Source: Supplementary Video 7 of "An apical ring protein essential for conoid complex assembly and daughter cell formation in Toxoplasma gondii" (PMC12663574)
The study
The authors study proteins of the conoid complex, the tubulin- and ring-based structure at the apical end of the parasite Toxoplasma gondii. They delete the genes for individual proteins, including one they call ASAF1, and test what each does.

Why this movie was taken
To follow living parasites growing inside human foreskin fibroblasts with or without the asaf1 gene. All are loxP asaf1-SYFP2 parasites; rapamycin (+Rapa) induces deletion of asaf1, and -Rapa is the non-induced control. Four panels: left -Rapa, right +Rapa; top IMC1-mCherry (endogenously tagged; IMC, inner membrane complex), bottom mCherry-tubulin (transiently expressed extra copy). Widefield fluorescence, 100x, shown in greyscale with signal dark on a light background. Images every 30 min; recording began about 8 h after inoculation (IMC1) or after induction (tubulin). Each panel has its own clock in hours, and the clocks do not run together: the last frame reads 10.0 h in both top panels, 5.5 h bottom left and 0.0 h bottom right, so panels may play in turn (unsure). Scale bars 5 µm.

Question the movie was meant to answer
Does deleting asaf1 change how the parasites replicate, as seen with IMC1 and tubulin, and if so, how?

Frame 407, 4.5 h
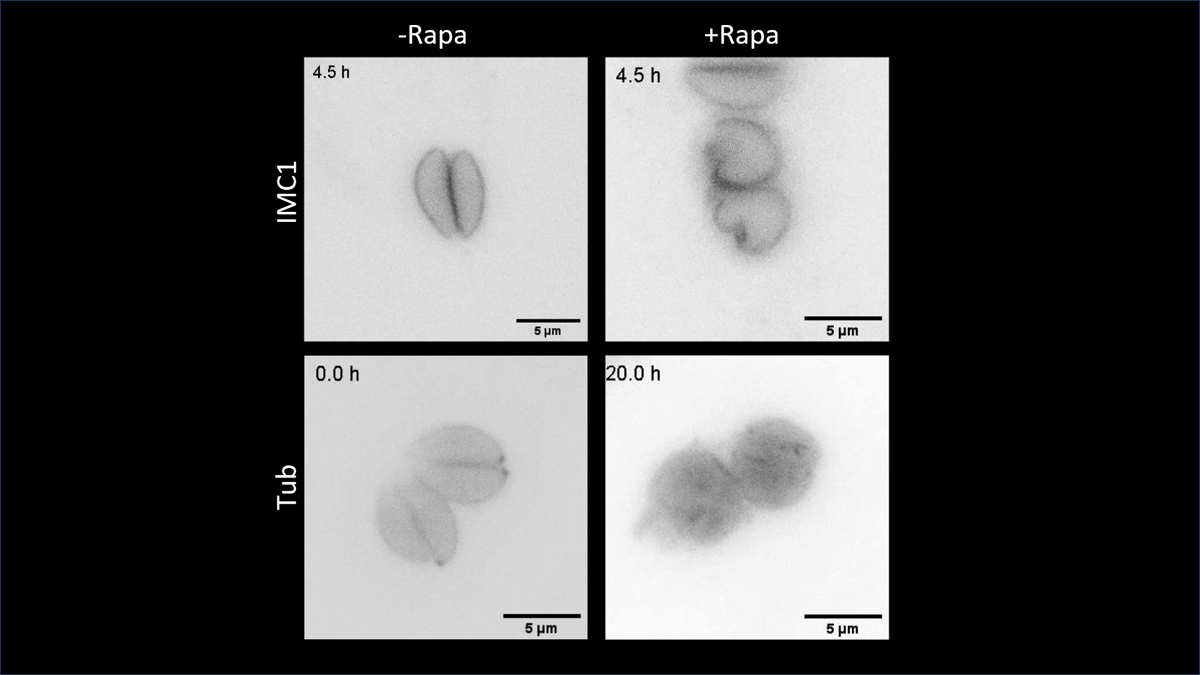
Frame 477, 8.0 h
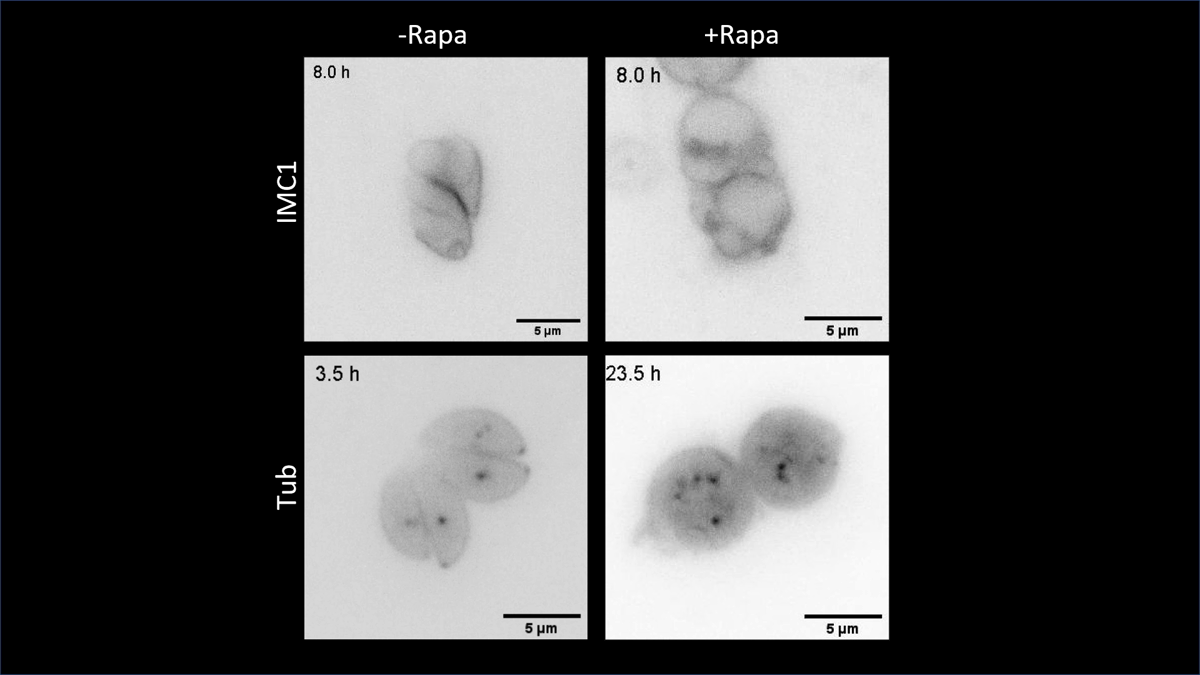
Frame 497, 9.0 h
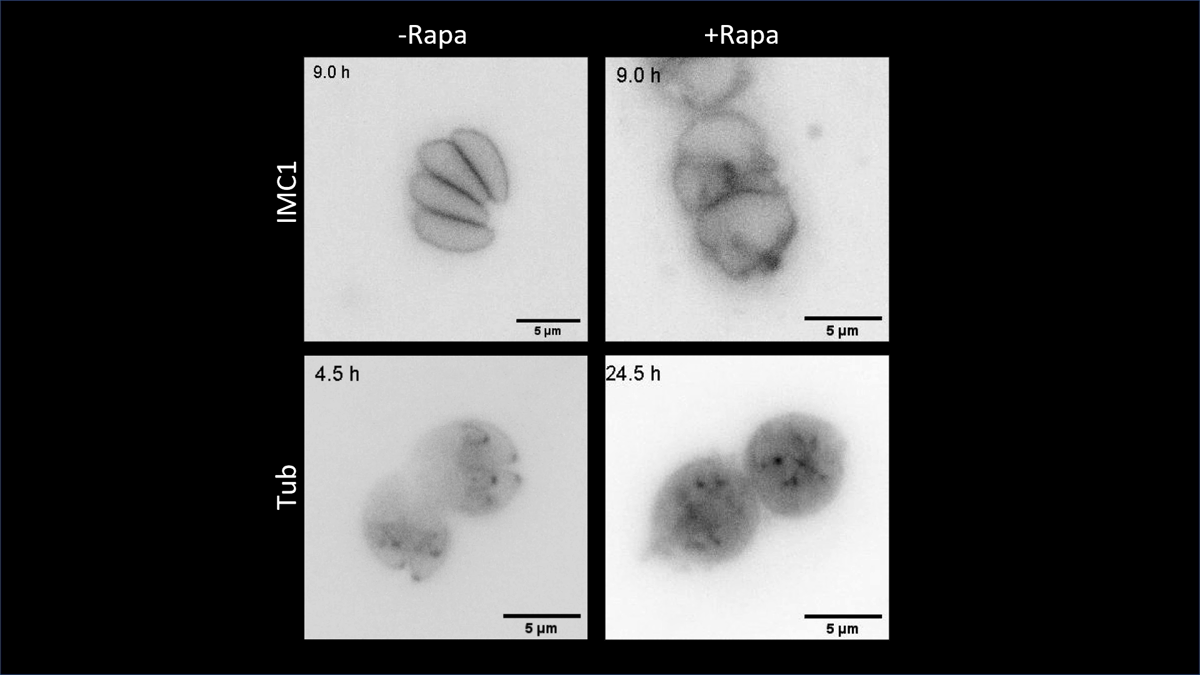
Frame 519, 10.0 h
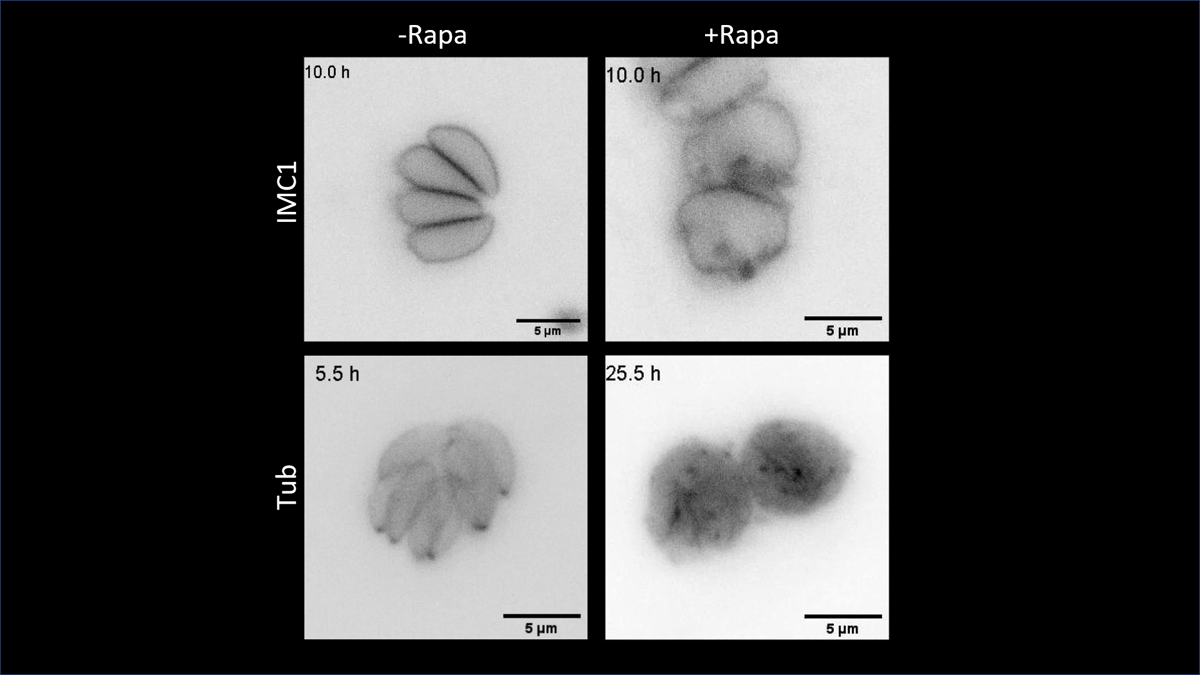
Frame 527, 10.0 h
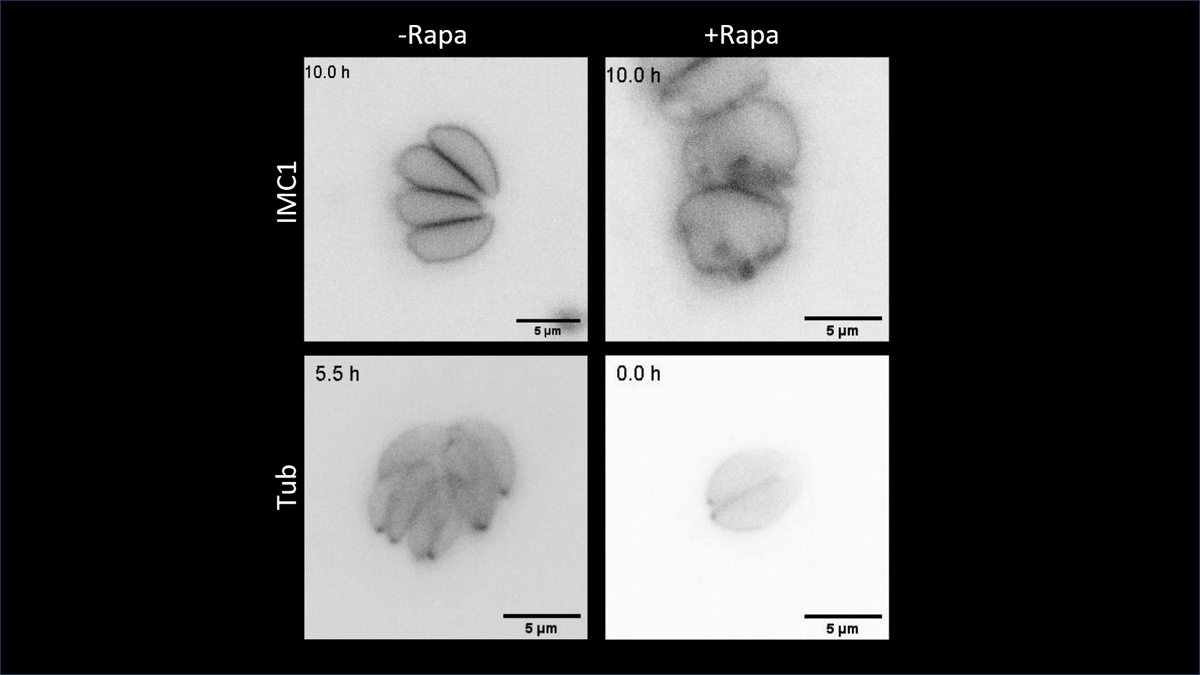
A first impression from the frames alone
Two very dense tubulin foci become about seven within one interval, so foci may fragment rather than duplicate. Seen: at 22.0 h each cell has one or two foci. At 23.0 h one cell holds two compact foci, among the densest in this recording, with much fainter spots. At 23.5 h it holds about seven smaller foci, and by 24.5 h only a few clear ones remain. The notes read the larger number as repeated spindle or centrosome duplication. A rise from two to about seven in 30 min is too abrupt for successive nuclear cycles. Inference: the two dense foci could be large spindles or clustered organising centres that break up when no apical scaffold holds them. Alternatively, many pre-made centres may recruit tubulin at once. Caution: control mothers also pass from one or two foci (3.5 h) to several (4.0 h), so part of this is a normal step at a larger scale, and single-plane imaging may hide foci.

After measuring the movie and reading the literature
Bright tubulin dots multiply as spindles mature
In one Toxoplasma cell that cannot build daughters, a group of two strong and two weak tubulin dots becomes four to seven dots within half an hour, but all four normal control cells also double their dots in one such step, so this is most likely ordinary spindle maturation and not organising centres shattering.

Toxoplasma normally builds two daughters around one dividing nucleus. Without ASAF1 no daughters form, yet nuclei keep dividing. The first reader saw two very dense tubulin foci in one such cell become about seven in 30 minutes and proposed that organising centres fragment.

What cannot be tested comes first. This recording has no marker for centrosomes, kinetochores or nuclei, one focal plane, and 30-minute steps. What each focus is, and which becomes which, is inferred. The event was seen in one cell once.

The event is partly as described. Time points are real and evenly held. At 23.0 h there are two dense foci and two weaker ones. At 23.5 h there are seven at a moderate threshold, but only four at a strict one, which is no rise at all.

The control comparison is the strongest evidence. With one detector, and conoids and cell edge cut off, four of four control mothers doubled their internal foci in one step, five to ten in all. The induced pair went from six to seven, or seven to twelve, depending on threshold. ASAF1-positive cells therefore show a jump at least as large, and loss of the scaffold is not needed to explain it. The dense foci are also not unusual in size: relative to local tubulin they measure 111 and 56, against 109 and 66 in the same pair at 4.0 h and 87 and 101 in controls.

Positions fit a mixed event. The low patch and one dense focus keep successors within about 0.3 um; only the other dense focus is replaced by a cluster 0.44-1.08 um away. Earlier, at 12.0-12.5 h, both induced cells doubled their foci as paired lobes.

Some results went against me. In the first induced round only one of two cells split its focus. The low patch could not be fitted as a spot. Signal falling from 19.0k to 15.0k suits either splitting or breaking.

The source paper supplies the anatomy: one spindle gives two poles, each with centrioles and nascent microtubules, and fixed induced cells show the same parts in disorder. It calls the live dots spindle microtubules, prints this very pair to 14.5 h, and shows centrosome and kinetochore markers still dividing. Striated-fibre mutants gave the same continued mitosis without budding.

I conclude that spindle maturation at several sites is most likely (about 80%), with hidden depth as the main rival. What is new is one unpublished count in one cell. Interest is low.

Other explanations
1. Fragmentation for want of an apical scaffold (about 5%). For: focus A vanishes with three spots 0.44-1.08 um away; signal falls only from 19.0k to 15.0k. Against: 4 of 4 controls with ASAF1 do the same; 2 of 3 sites keep a near successor; foci are normal in size for the tubulin level; the source reports normal duplication of centrosome, centromere and kinetochore markers. Decisive test (centrin plus kinetochore marker in live z-stacks) cannot be run here.
2. Existing centres recruiting tubulin together: fits the low patch and the sister cell; part of the best explanation, not separable from it here.
3. Focus change or hidden depth as main cause (about 10%): single plane, faint blurred features at 23.0 h fit; cannot be excluded.
4. Missing or spliced frame, display rescaling, noise: rejected.
About 5% is left for causes not listed.

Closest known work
Nearest: PMC12663574 (source, opened): same cells, dots named as spindles. Left over: only the focus count over one 30-min step.
PMC3519896 (passages opened): loss of striated fibre assemblin gives multinucleate Toxoplasma without daughter microtubules that enter another mitosis, two centrosomes per nucleus. Different gene, fixed cells.
PMC12421850 (passages opened): normal sequence of spindle poles, centrioles and nascent microtubule rafts by expansion microscopy; gamma-tubulin loss. No ASAF1, no live tubulin.
PMC12918799 (passages opened, preprint): fast depletion of the same protein (named APR8); microtubules made but not anchored. Fixed cells.
PMC7791101 (passages opened): AP2IX-5 loss blocks budding while nuclei multiply. Different gene, no tubulin foci.

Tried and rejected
Missing or duplicated frames (none). Noise (inverted contrast gives 0-1 spots at 4 s.d. in the frames compared, 2 in one early frame). Abnormally large foci (normal after scaling). Conserved signal as proof of fragmentation (fits spindle splitting equally). Gaussian fits failed for the low patch and one crowded control focus (discarded). First control counts (5 to 11-12) caught the scale bar and conoids; rerun with these cut off gave 5 to 10, which replaces them. My earlier statement that one control mother goes from one focus to three or more holds only at some masks and thresholds and is withdrawn as a main point. No count was made in Supplementary Videos 5 and 6.

